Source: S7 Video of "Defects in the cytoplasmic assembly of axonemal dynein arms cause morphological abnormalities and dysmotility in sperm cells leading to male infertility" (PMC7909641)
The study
The authors examine men with primary ciliary dyskinesia who carry mutations in genes for dynein axonemal assembly factors, proteins that help build the outer and inner dynein arms (the motor complexes of cilia and flagella) in the cytoplasm. They compare the men's sperm flagella and respiratory cilia with those of healthy controls, using high-speed video, immunofluorescence and electron microscopy, and also do semen analyses.

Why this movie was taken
It is the healthy control for the sperm videos; the videos after it show sperm from affected men. For this analysis, 10 µl of liquefied human ejaculate was filmed at 37°C on an inverted microscope (20x or 40x; which one was used here is not stated) with a Basler camera. No fluorescent marker is described; the image is greyscale transmitted light, in a single panel. Frame rate, real duration and scale are not given, and no clock or scale bar is visible in the frames supplied.

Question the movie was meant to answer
What do the sperm and their flagella from a healthy control do over time, as a reference for judging motility in the affected men?

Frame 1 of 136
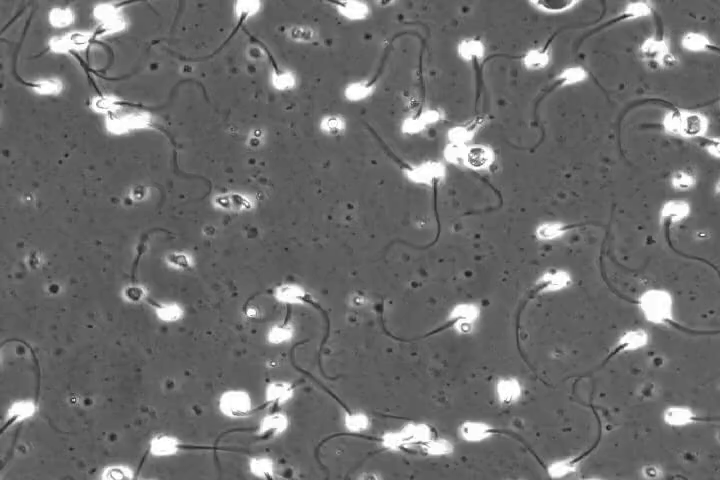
These are sperm from a healthy man in liquefied ejaculate, and their flagella are held in curves of the kind an active beat produces, although one frame cannot show that any of them is moving. Each cell has a compact head packed with condensed chromatin, seen as a bright body. Behind it, a thicker proximal stretch that should include the mitochondria-bearing midpiece leads into a long flagellum that thins toward the tip.

Inside the flagellum runs the axoneme, nine doublet microtubules around a central pair. It is known from other work that outer and inner dynein arms use ATP to slide neighbouring doublets, and that restraint and alternating dynein activity turn sliding into bends that travel tipward and push the cell forward. Assembly factors preassemble these arms in the cytoplasm during sperm development, so this control sets the beat that men lacking such factors can be judged against.

Here the flagella are full length, with single arcs in some cells and S-shaped double bends in others, consistent with different phases of a beat, though a stiff, immotile tail can also be curved. Several heads lie clumped together, and a few granular round cells, probably leukocytes or immature germ cells, sit among them. Whether the bends travel is the test to come.

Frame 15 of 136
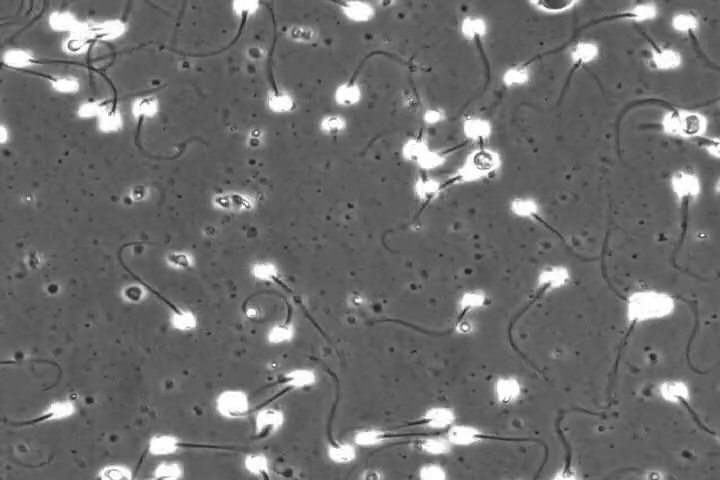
The dynein motors are working in most of these sperm: bends form and reverse in their flagella, turning frame 1's arcs into evidence of active beating. In the sperm whose tail passes a small round cell, the flagellum sweeps to one side, returns and sweeps out again, repeating its shape after about eight frames. This fits dynein activity switching between opposite sides of the axoneme.

Freely swimming cells advance head first with the tail trailing, and the head swings as the tail pushes. One sperm's head alternates between a broad oval and a compact bright form, probably as its flat face and edge turn toward the viewer, suggesting rolling.

Another sperm swims into a large bright clump. Sperm gathered around the granular round cell beat and jostle but make little headway, so their poor progress need not mean motor failure. A few sperm keep hooked or straight tails throughout, but a still tail is not proof of a dead motor: the sperm midway between the round cell and the bright clump holds one long arc until frame 13 and then starts to bend.

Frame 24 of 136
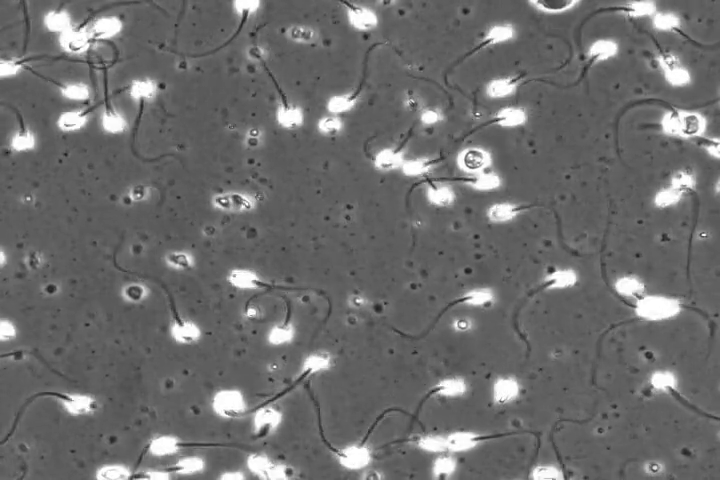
The beat now shows its propulsive feature: bends run from head to tip. In the free sperm beyond the granular round cell, a curve forms close to the midpiece, moves down the flagellum, and another arch rises behind it while the head advances. This is what sequential dynein-driven sliding along the axoneme would produce, each passing bend pushing fluid backward. The head gains only about its own length over these nine frames, and its tail changes shape gradually from frame to frame, so faster hidden beats are unlikely.

The crowd around the round cell is loosening. One sperm turns and swims past it, others spread out, and the cell itself shifts slightly, probably dragged or nudged by the beating tails. This supports crowding, rather than motor failure, as the limit there.

The large bright "clump" noted earlier includes at least two overlapping heads, since one now separates from it. A few hooked or straight-tailed sperm still hold their shape, consistent with immotility.

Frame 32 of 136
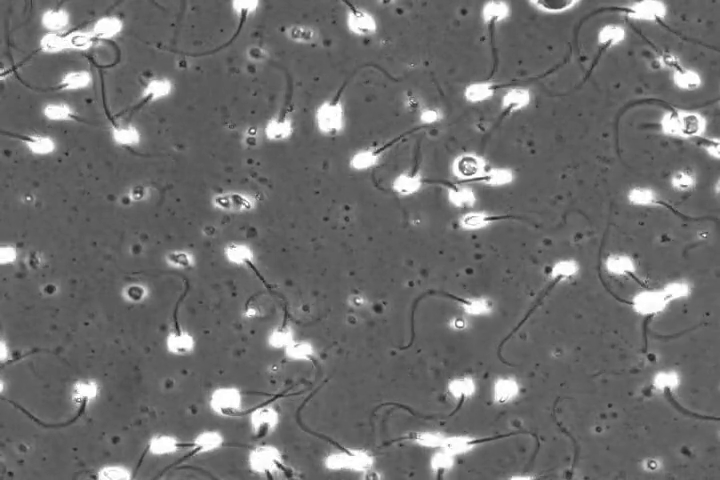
The free sperm below the granular round cell now shows alternating bends: a high arch behind its midpiece slides to the outer part of the flagellum within about five frames, and a shallow curve of opposite sense follows. That is expected if dynein activity switches sides of the axoneme as each bend moves tipward. Its head advances about one head length, going from an outlined oval to a solid bright body and back. This strengthens the case for rolling at a pace similar to the beat, though tilting or focus could contribute.

Motor output is not uniform. One sperm's tail goes from an arch on one side, through nearly straight, to an arch on the other over these eight frames; because shapes change gradually between frames, this points to a slower beat.

More sperm disperse from the round cell, and another head protrudes from the bright clump, so it holds overlapping cells, not one body. A long curved tail there stays still while its neighbours move, consistent with an immotile cell.

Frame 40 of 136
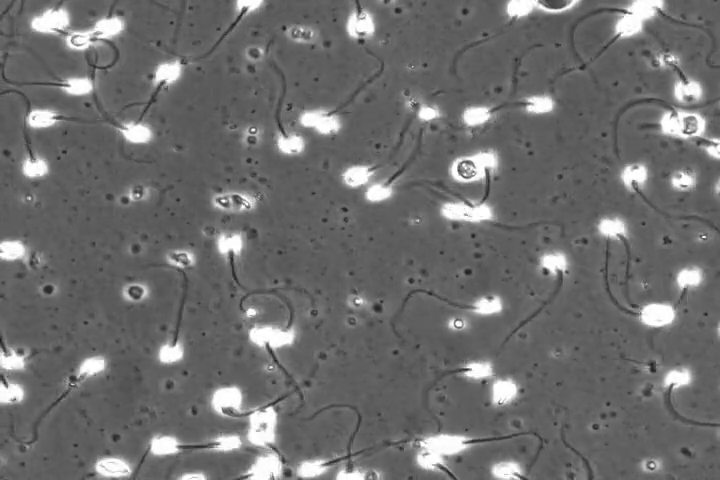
The motile sperm keep beating, and this interval shows how their asymmetric pushes and contacts steer them. The sperm pressed against the granular round cell pivots about a quarter turn, its tail swinging from lying beneath that cell to pointing away from it. Its head stays beside the round cell, so the flagellar force here turns the cell more than it moves it forward; adhesion or simple blocking could explain that. The free sperm below runs into a neighbour and their heads overlap, yet bends still form in its tail, so its slow progress is now partly mechanical.

At the bright clump, two beating sperm pull clear, leaving one oval head whose long curved tail has barely changed. This supports the clump being motile cells overlapping an immotile one.

Elsewhere a deep tail arc nearly straightens within about two frames as its head swings round. Dynein-driven bending therefore seems faster in this cell than in slower neighbours, though sampling could hide part of the beat.

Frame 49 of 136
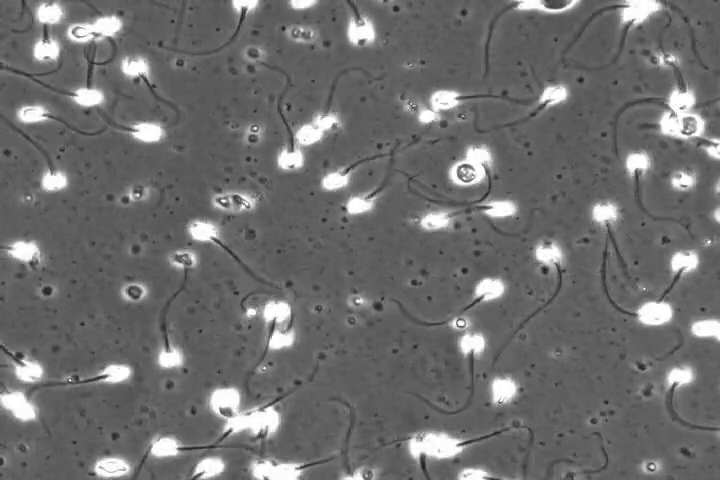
The free sperm by the small round body out in open fluid shows bend travel clearly. A high arch slides toward its tail tip by frame 43, the flagellum flattens, and by frame 49 a deep curve of opposite sense has replaced it. This half-cycle or so fits dynein activity switching sides of the axoneme, yet the head tilts and shifts by less than its own length. Bending alone therefore does not guarantee much progress here; attachment to the glass or drag near it could explain that.

Below it, another sperm slides past a stationary bright head and then, around frames 44-46, swings through most of a quarter turn as its tail base moves across. Its head had just been touching that stationary one, so contact as well as a one-sided stroke could explain the swing.

The two overlapping sperm below the granular round cell slide past each other in opposite directions, so that encounter was brief, and my earlier claim that it mechanically slowed the sperm is weakened. The sperm held at the round cell still bends its tail without leaving. A few hooked, looped or long-arced tails remain unchanged, consistent with immotility or a long pause.

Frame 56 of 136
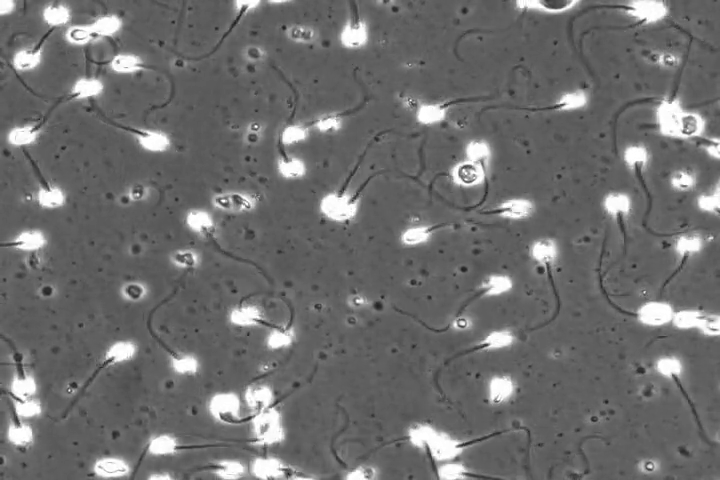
Two sperm on the near side of the granular round cell now swim into each other, and their dynein-driven beating survives the contact. Their heads close the gap and overlap by frame 54, yet each tail still reshapes, one bending from a shallow slope into a high arch. They stay together to the end of the interval; simple collision is enough to explain this, and lasting adhesion is not shown.

The pair that had slid past each other keeps separating. One head changes from elongated to round and back within about six frames, again consistent with rolling.

The sperm below the small round body brings its head up against that body, then swings back by most of a quarter turn at frames 53-54, returning to the heading it had around frame 42. This looks like the side-to-side yaw of a large, slow stroke rather than a steady turn. Its neighbour beside that body nearly holds its tail curve until frame 54, so its beat is slow or intermittent, which may explain its poor progress as well as drag does.

The sperm at the round cell keeps its head and proximal arc in place while its outer tail moves, favouring tethering. The looped tail of one sperm remains unchanged.

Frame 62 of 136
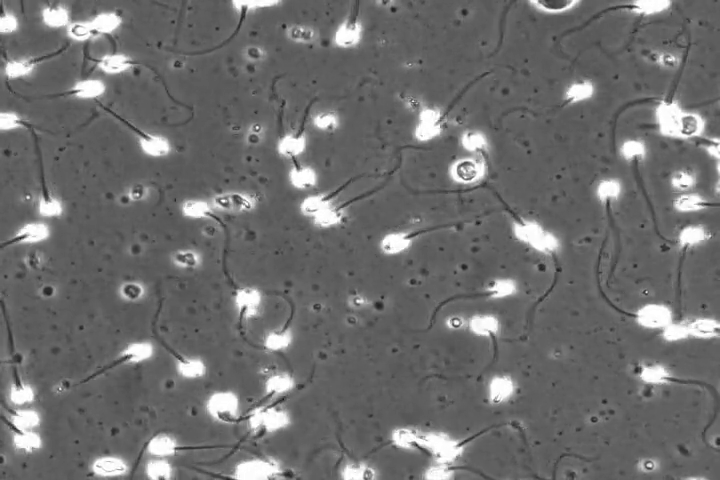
The motile sperm keep beating, and contact again redirects or holds them without stopping their flagella. The sperm just beyond the granular round cell steers through about an eighth of a turn and meets another head-on. Their heads touch by frame 61 and partly overlap by frame 62, while the second sperm's tail goes from one arc through a flatter, kinked shape to an S. Its dynein motors therefore still bend the axoneme against the obstruction.

The pair that collided earlier now lies side by side, with heads partly separated and tails nearly parallel, and has moved about a head length. This argues against firm head-to-head adhesion; their shared movement may reflect drag through the fluid between them.

The sperm below the small round body swings the other way again around frames 60-62. Since frame 40 its tail base has alternated between two directions roughly 65 degrees apart, switching about every seven frames, while its head has gained nearly two head lengths. That fits yaw from a large, slow beat, each half-stroke throwing the head to one side. The sperm at the round cell extends its hooked outer tail while its head barely shifts, still favouring tethering. The long-arced tail by the bright clump remains unchanged, consistent with immotility.

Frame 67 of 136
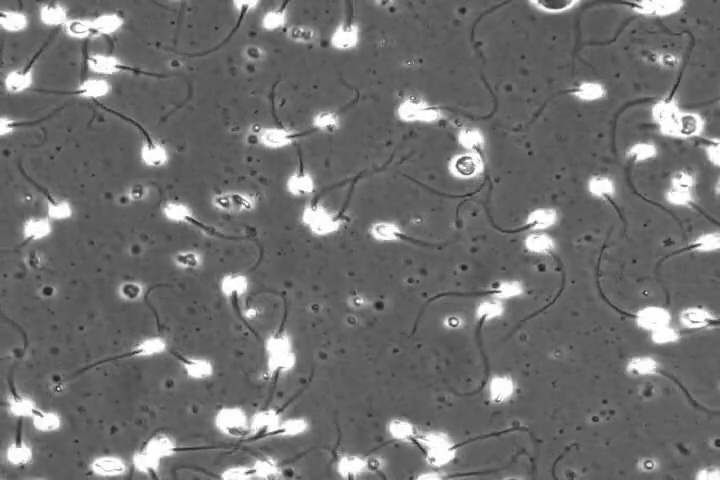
The head-on encounter beyond the granular round cell ends with the two sperm slipping past each other, so contact delayed them without locking them together. Their heads overlap until frame 64, lie side by side at frame 65 and are distinct by frame 67. Meanwhile one tail goes from nearly straight to a deep curve, so its dynein motors kept working through the collision.

A sperm to the far side of the side-by-side pair shows bend travel well: a sharp bend near its midpiece moves outward along the flagellum over these frames, while its head advances about one head length.

Below it, a beating sperm swims up to one whose tail hooks around a small bright body, and their heads meet by about frame 66. The hook has kept its shape in every frame so far and barely opens as its partner arrives, which fits either an immotile cell or a long pause. The sperm below the small round body likewise advances into its neighbour while its tail reshapes. The side-by-side pair overlaps again with its proximal tails now splayed, so it remains associated, and some adhesion is again possible.

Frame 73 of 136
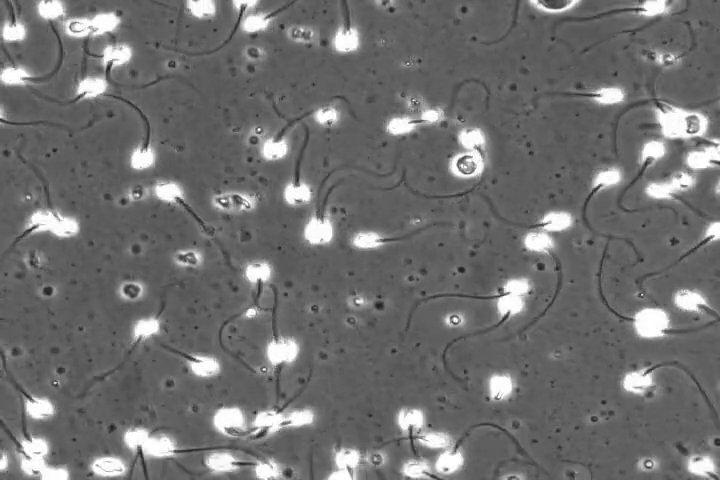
The healthy flagella keep starting new bends at the head end, and the start of a stroke is clear in a free sperm between the granular round cell and the bright clump. Its flagellum is nearly straight by frame 70. A bend then rises behind the midpiece, deepens into a broad arch by frame 73 and spreads outward as the head swings. This is what fresh dynein-driven sliding near the base would produce, with the head recoiling against the stroke. A neighbour's bend also sharpens and moves tipward as its head turns.

The associated pair now has tightly overlapping heads, and their splayed tails become parallel arcs by frame 73. Similar timing, perhaps from fluid coupling, could explain this, but one alignment does not establish synchrony.

Below the granular round cell, the two sperm that met head-on touch again around frame 69 and draw slightly apart by frame 73. One arches and reverses its tail. The other, which was still bending during the collision, now holds a single long arc with its tail base nearly fixed, so it has paused rather than lost its motors. The hooked sperm does change: with its partner's head pressed against it, its proximal tail straightens by frame 71 and only a tight curl is left round the small bright body. Its flagellum is therefore not rigid, although the push could bend it passively.

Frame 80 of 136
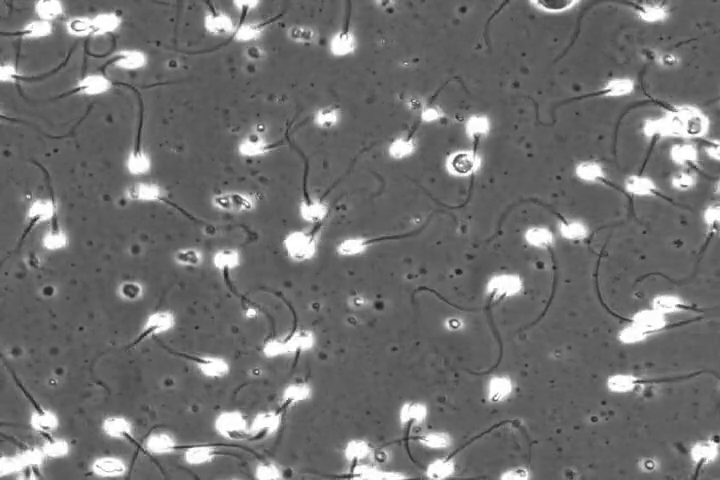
One flagellum now carries a single bend from mid-tail to near its tip, showing how each dynein-driven stroke runs out along the axoneme. In the sperm beside the elongated particle, a nearly straight tail curves by frame 75, bends almost at a right angle by frame 77, and has only a hooked outer end by frame 80. The head advances about its own length, consistent with tipward waves producing thrust.

The next sperm beyond it arches its tail past a small bright body until frame 77, straightens behind its head by frame 79 and carries a shallow S by frame 80, so that body does not hold it.

The sperm long held at the central granular round cell starts to leave: its head is clear of that cell by frame 80, with the tail still running beneath. The beat pulls it off, so the attachment was weak or only an obstruction.

Pairs with overlapping heads remain associated, but their parallel tails diverge by frames 78-80, which weakens the suggestion of sustained fluid-coupled timing. The sperm that stopped after its head-on collision keeps its long arc. The sperm with its tail round the bright body curls from nearly straight back into a hook by frame 80, so it is moving slowly or being bent by its partner.

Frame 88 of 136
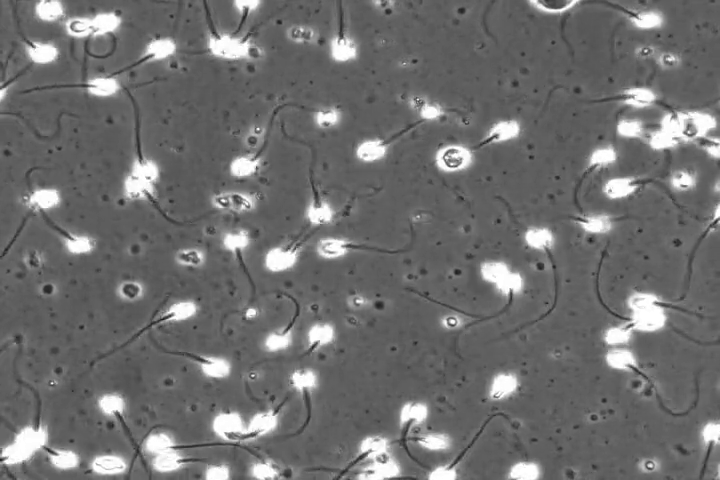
The flagella carry a bend down their length and turn it into slow forward progress. This is clearest in the sperm beside the small bright body: a bend near its midpiece at frame 81 lies far out along the tail by frame 85, and the head advances most of its own length by frame 88. A neighbour's head changes from solid bright to outlined oval by frames 87-88 as its tail end curves, again consistent with rolling.

The sperm leaving the central granular round cell completes its escape. Its head swings through roughly a sixth of a turn around frames 81-86 and ends about a head length clear, with only the outer tail still beneath that cell. One-sided bending against an obstacle would explain both the turn and the release.

The hooked sperm and its beating partner part by frame 88. The hook is steady here while the partner's tail bends and its head draws away, so the contact was temporary; since the hook had opened and re-formed earlier, the cell is better read as paused or very slow than as immotile.

Near the bright clump, one nearly straight tail swings round into a deep curve as its head turns and advances, suggesting that asymmetric bending steers it. A new head-to-head contact forms at the end of another sperm's approach, while the oval head's long-arced tail still does not move.

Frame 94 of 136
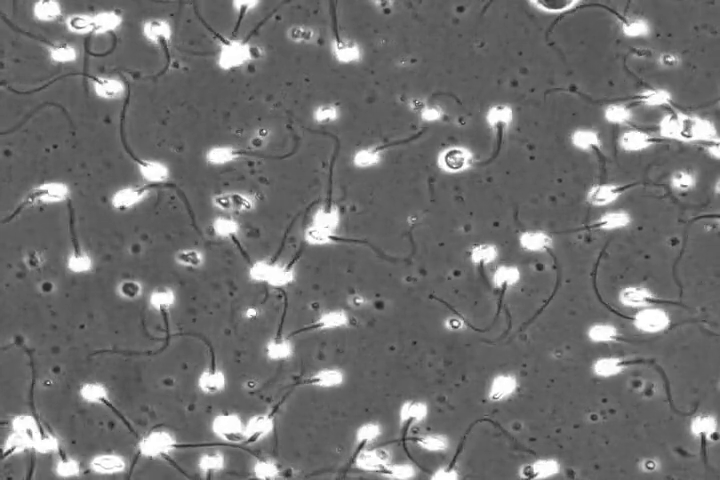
These flagella keep starting bends behind the midpiece and passing them tipward, and one sperm shows how a stroke steers the cell. Between the two small round bodies and the lower cluster, its tail is nearly straight at frame 88, bends behind the midpiece by frame 90, and carries the bend to mid-tail by frame 94. Its head meanwhile swings through roughly an eighth of a turn, as expected if dynein-driven sliding on one side of the axoneme bends the tail and the head recoils. Its crossing neighbour starts a similar bend around frames 92–93, so the two beats are not in step.

Several contacts prove brief: two overlapping heads part from frame 90 onward as one cell arches its tail and swims off. Another pair spreads into two heads, yet stays side by side with its tails nearly parallel, leaving adhesion or fluid coupling possible. A new head overlap also forms nearby.

By the bright clump, a beating neighbour draws partly clear of the long-arced sperm, whose shape still does not change, again consistent with immotility.

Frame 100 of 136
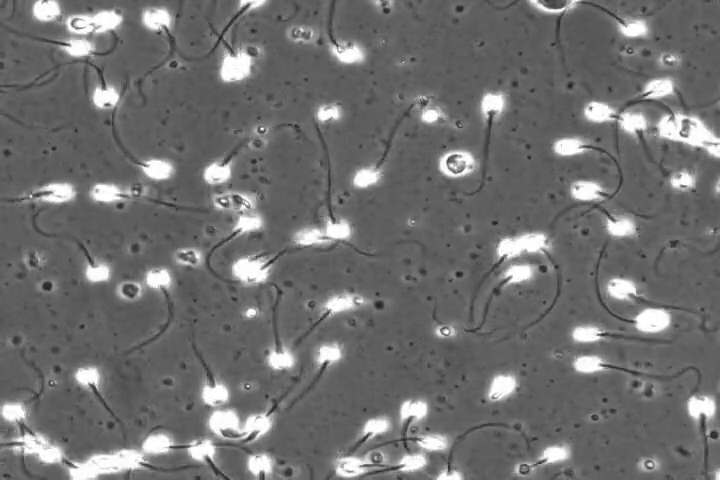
Bends are running off the ends of these flagella, and the strokes also untangle crossed cells. Among the small particles below the elongated one, two sperm start with crossed tails. In one, a bend at mid-tail lies near the tip by frame 98, leaving a shallow curve. The other's broad arch moves outward and flattens, and by frame 100 the tails are apart, so the crossing was not lasting adhesion.

The sperm beside the elongated particle does the reverse: its straight tail curves by frame 96 and forms a deep C by frame 98, while its head shifts little. New dynein-driven sliding near the base would explain this; contact with the particle may limit progress. A neighbour passes an arch outward and advances about one head length.

Below the granular round cell, a beating sperm swims into head contact with the one whose tail has held a long arc since about frame 66; the arc does not change, so the pause continues. The hooked sperm near the small bright body now straightens the tail behind its head by about frame 96, leaving a loop at the outer end. No other head is pressing on it, so slow activity of its own axoneme is the likelier cause. By the bright clump, the oval head's long-arced tail holds its shape as its motile neighbour draws clear.

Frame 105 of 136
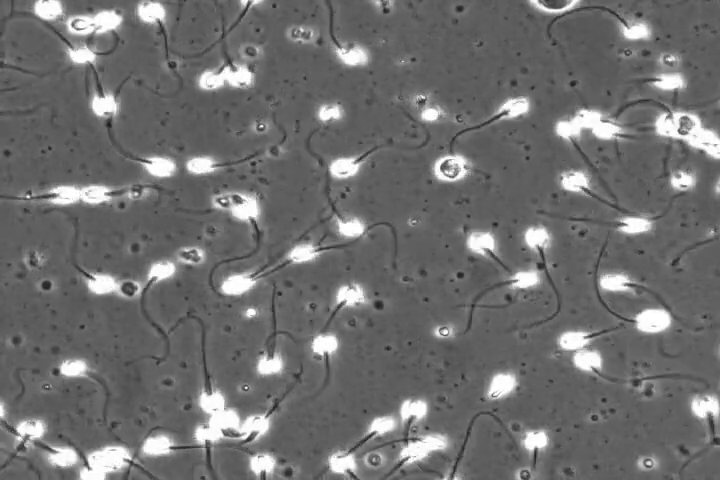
Each bend sent tipward also reorients the head, and one stroke near the granular round cell at the edge of the field shows the whole sequence. A free sperm starts with a deep C in its tail; the bend moves outward to a hook near the tip by frame 103, and the flagellum is almost straight by frame 105. Meanwhile its head turns through roughly an eighth of a turn and swims into two other heads. The sperm near the central round cell turns further: a bend rises behind its midpiece around frames 101-103 and its head swings round, while its outer tail lies against or behind that cell, which may act as a pivot.

The contact below the central round cell breaks by frame 102 as the beating partner backs off and turns away. The sperm left behind, still since about frame 66, bends again: its smooth arc becomes an S by frame 104. It had beaten earlier, so its motors had paused and not failed; whether the contact restarted them is a guess. The hooked sperm's outer loop also opens, leaving its tail straight by frames 102-103, which fits slow activity. The oval head's long-arced tail still does not change.

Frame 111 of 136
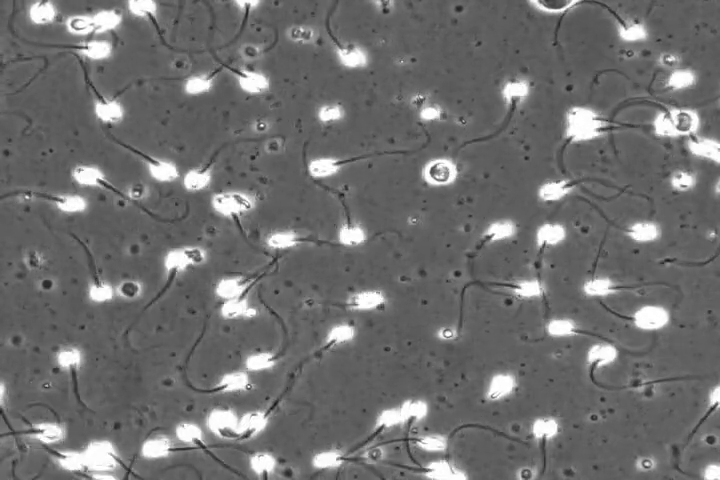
The flagellar stroke now frees a sperm from the lower cluster. Its tail starts nearly straight with a hooked end; from frame 107 a bend builds behind the midpiece and deepens to a J while the head swings about a quarter turn and clears its neighbours by frame 110. New dynein-driven sliding near the base, with head recoil, explains this, though contact may also add leverage.

The sperm beside the elongated particle shows the later part of a stroke: its bend moves from mid-tail almost to the tip while its head advances roughly one head length and meets the particle.

Contacts again prove temporary. Two sperm meeting head-on overlap until about frame 107, then pass and separate, one passing a bend outward as it goes. Another overlapping pair parts, and a head near the small bright body resolves into two.

The sperm that restarted near frame 103 carries its bend outward, leaving a nearly straight tail with only a hooked end by frame 109, as a working axoneme would. The once-hooked sperm by the small bright body bends its straight tail in again by frame 110. The oval head's long-arced tail remains unchanged, consistent with immotility.

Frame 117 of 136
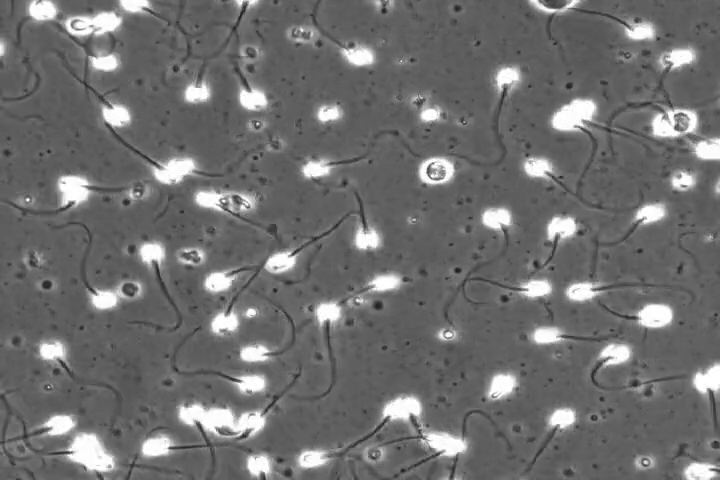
The dynein-driven strokes carry sperm off obstacles as easily as into them. The sperm that had met a particle deepens its tail from a shallow curve into a C by frames 113-114. It then sends that bend into the outer flagellum by frame 117 while its head moves about one length clear, so the particle had not captured it.

A sperm above the lower cluster shows a faster stroke. Its nearly straight tail had lain along another cell's tail. By frame 114 it bends away behind the midpiece, and by frame 117 the bend is far out and the proximal tail straight. The head reorients meanwhile, as recoil against sliding on one side of the axoneme would predict.

Two overlapping heads nearby part completely, while other sperm form at least two new head overlaps from frames 113-114. Reversible collision therefore explains most contacts in this crowded sample. Below the bright clump, a hooked tail lying across small dark particles changes little while its head tilts. That flagellum was passing arches outward around frames 94-100, so it is stalled or held against the particles, not dead.

